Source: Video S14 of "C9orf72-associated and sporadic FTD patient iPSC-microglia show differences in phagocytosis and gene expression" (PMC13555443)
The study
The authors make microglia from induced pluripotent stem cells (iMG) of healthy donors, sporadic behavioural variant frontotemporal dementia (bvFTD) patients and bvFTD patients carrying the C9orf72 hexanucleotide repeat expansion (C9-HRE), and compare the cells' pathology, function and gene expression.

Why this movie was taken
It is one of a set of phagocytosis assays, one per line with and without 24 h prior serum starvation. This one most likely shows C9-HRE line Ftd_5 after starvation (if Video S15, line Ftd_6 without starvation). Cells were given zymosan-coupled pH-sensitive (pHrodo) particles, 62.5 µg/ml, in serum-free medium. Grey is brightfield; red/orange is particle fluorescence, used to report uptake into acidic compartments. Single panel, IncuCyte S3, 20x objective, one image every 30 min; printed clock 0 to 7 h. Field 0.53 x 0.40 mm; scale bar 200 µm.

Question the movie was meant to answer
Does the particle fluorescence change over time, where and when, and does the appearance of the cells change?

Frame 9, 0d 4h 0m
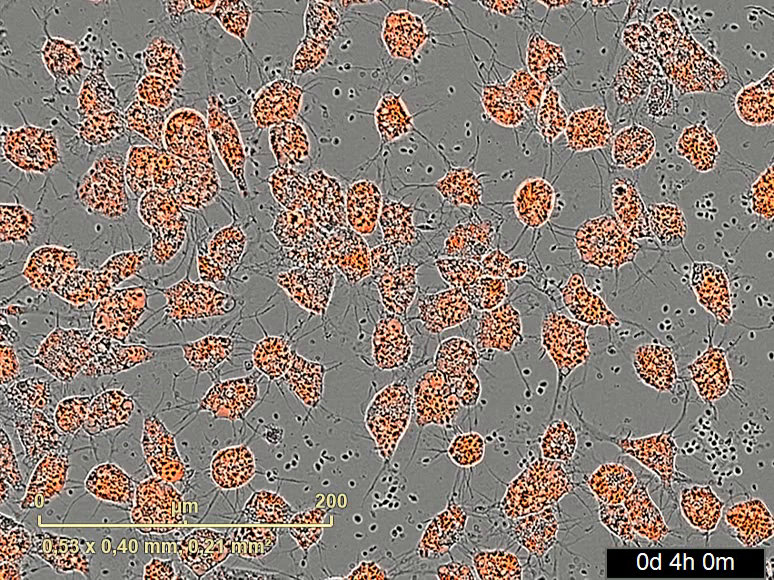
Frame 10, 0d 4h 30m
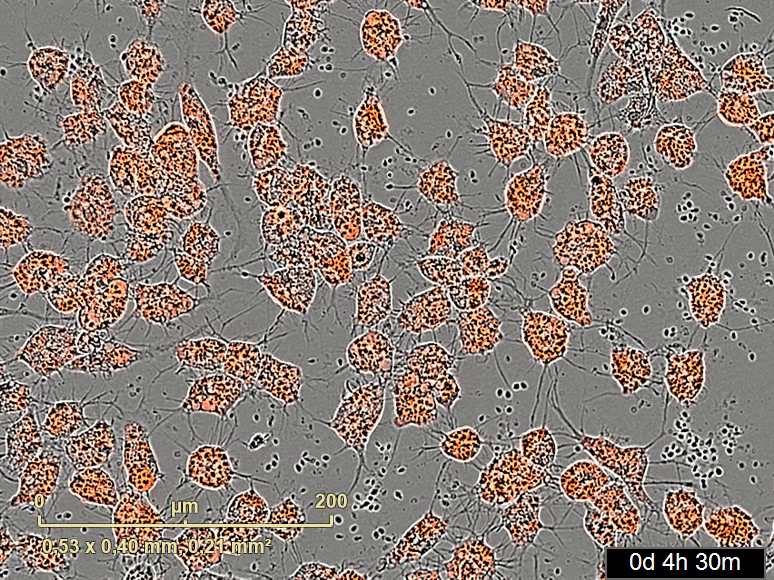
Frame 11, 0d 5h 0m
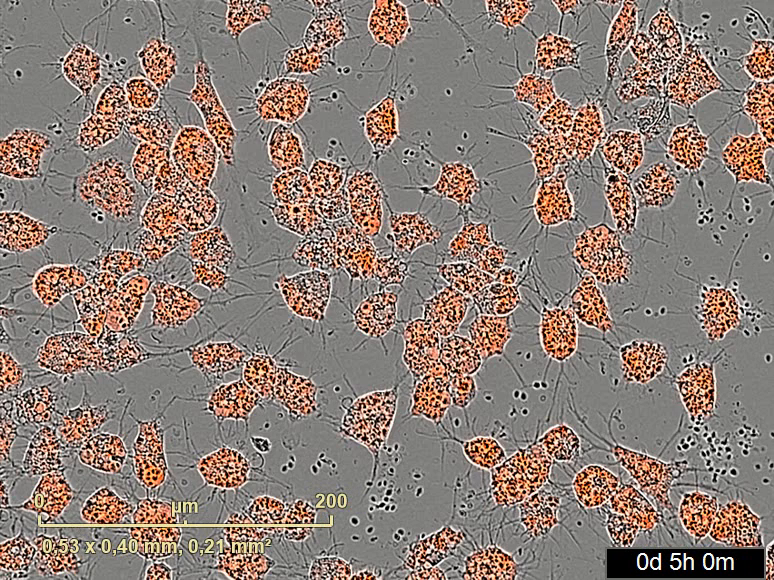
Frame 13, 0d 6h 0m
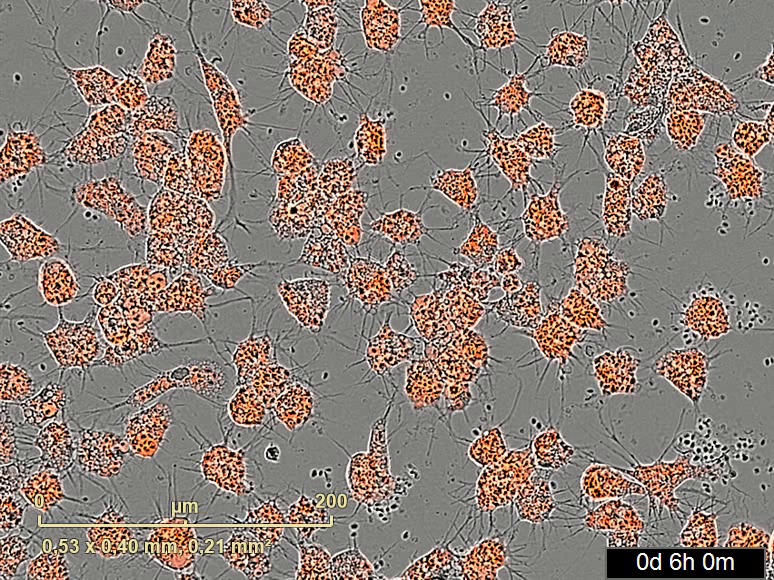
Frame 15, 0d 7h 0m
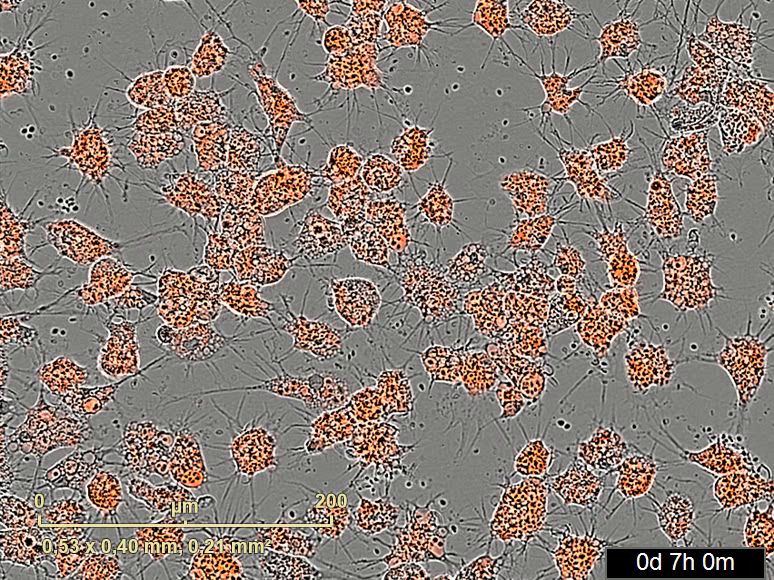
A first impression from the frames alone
Smooth, evenly fluorescent vacuoles persist beside granular zymosan, suggesting dye freed from particles into swollen phagolysosomes. Seen: the large cell carries smooth, rounded, evenly fluorescent areas at one edge from about 4 h, conspicuous at 5 h 30 min when its outline is notched, while the rest of the cell is granular. Some vacuoles in other cells at 7 h look clear instead. Known: phagolysosomes digest their load and can swell when membrane recycling or PIKfyve-dependent fission is slow. Inference: fluorescent and clear vacuoles may be successive stages, with soluble dye first released and then lost or de-acidified, which could contribute to the late signal slip. Overlay smoothing and material above or below the vacuole could mimic fluorescent filling.

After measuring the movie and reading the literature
Smooth red-filled vacuoles in zymosan-fed human microglia
In this movie some microglia fed acid-sensing yeast particles show smooth, evenly red vacuoles about 5 µm wide from about 1 h, as do cells in other movies of the set, so they look like ordinary fluid-filled phagolysosomes, although red light from above or below them could not be excluded.

What cannot be tested comes first: there is no depth information, membrane, nuclear or wall stain, pH-insensitive dye or no-zymosan well, so whether dye is free in a vacuole stays inference.

Microglia enclose yeast-wall particles in phagosomes that acidify, and an acid-sensing dye then lights up. The first reader saw smooth, evenly red areas and proposed dye freed into swollen phagolysosomes late in the movie.

The areas are in the pixels. In the group right of centre, 7 of 8 hand-placed sites (frames 9-15) are redder than a luminance-matched ring; the frame 8 site is not (17 against 25). At 7 h, lower left, 3 of 6 vacuole-like sites are red, some with a dark particle, and 3 are near-clear. Lateral spill is small (1.3 at 4-6 px). The overlay loses colour on black and white pixels, so part of the contrast with granular cytoplasm is display. I trust that the smooth areas are red, less that they are brighter than neighbours.

The timing needs correction. Smooth red patches occur from 1 h and do not rise later (27 detections in 15 frames). One edge vacuole reads as clear at 30 min and red at 1 h (13.7 against 3.7), but at 1.5 h it is equivocal (10.9 against 7.9 matched, 12.3 whole ring). This single sequence, with identity inferred, runs opposite to fluorescent-then-clear. No vacuole could be followed in the named group, because cells regroup between 30 min frames.

Similar patches are plain in 2 of 4 other movies (sporadic FTD starved; second C9 line starved), few in the unstarved movie of the same line, and doubtful in the healthy control, where detections do not exceed their ring and many are false. They are therefore not confined to C9 lines; frequencies cannot be compared.

The best reading is fluid-filled phagolysosomes, or vacuoles fused with them (about 50%). Haze from above or below, with display clipping, is the main rival (about 30%); eccentric nuclei and degenerating cells are less likely. PIKfyve failure, loss of acidity and a link to the late dip are unsupported; the paper's group curves still rise at 7 h.

Figure 6 was viewed and article and supplement passages were read; none mentions vacuoles. The nearest paper opened, PMC9163141, already describes soluble digested cargo inside macrophage phagolysosomes; PMC13143211 describes macropinosome-phagosome fusion in Dictyostelium. What remains new is only a low-resolution sighting in iPSC-microglia. A confocal stack with wall stain and a pH-insensitive dye would settle it.

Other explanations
1) Out-of-focus fluorescence above or below a clear vacuole or nucleus, plus display clipping (about 30%). FOR: widefield; overlay makes mid-grey look redder; f8 and f4 sites do not stand out; mmc4. AGAINST: near-clear vacuoles beside red ones at 7 h; f3 site 13.7 vs 3.7; lateral spill small. Vertical haze was not tested. 2) Eccentric nuclei as main cause (about 12%). FOR: size, single disc in some cells. AGAINST: several per cell and particles inside at 7 h; no nuclear stain. 3) Cells degenerating or blebbing (about 8%). FOR: pale vacuolated cells lower left at 7 h. AGAINST: examples from 1 h in cells with normal outlines and processes.

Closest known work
Nearest opened: PMC9163141 (passages): macrophage phagolysosomes contain soluble digested fluorescent products and can discharge them while keeping the particle. Same: soluble cargo in the lumen, pHrodo reference. Different: confocal, macrophages, 3 µm engineered particles, no large smooth vacuoles described in the passages read. PMC13143211 (opened, passages): Dictyostelium macropinosomes fuse with yeast phagosomes via PIKfyve; the fusion route, in another organism, without freed dye. PMC10121169 (opened, passages): C9orf72 iPSC-microglia with pHrodo zymosan show less uptake; keyword passages showed no vacuoles. Not opened, search listing only: PMC9203271 (macropinosome shrinkage), PMC8610251 and PMC11171791 (PIKfyve loss enlarges lysosomes). Left as new: only the sight of such vacuoles in zymosan-loaded iPSC-microglia at low resolution, cause unknown.

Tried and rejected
First vacuole counter gave no output; the rewrite and a second version mostly counted gaps between cells, so their totals were discarded. In a check only about 21-30% of smooth patches with red surroundings exceeded their ring in the main movie (most of the viewed patches were gaps), so no frequency of red vacuoles can be given. The red-patch filter needs red by design, so its 96% above ring in the main movie is biased; it misses vacuoles that hold particles. Sites in a check were hand-placed, not blind. Tracking was not possible at 30 min steps. No line or starvation comparison: one field per line, unequal density, false detections in mmc4.

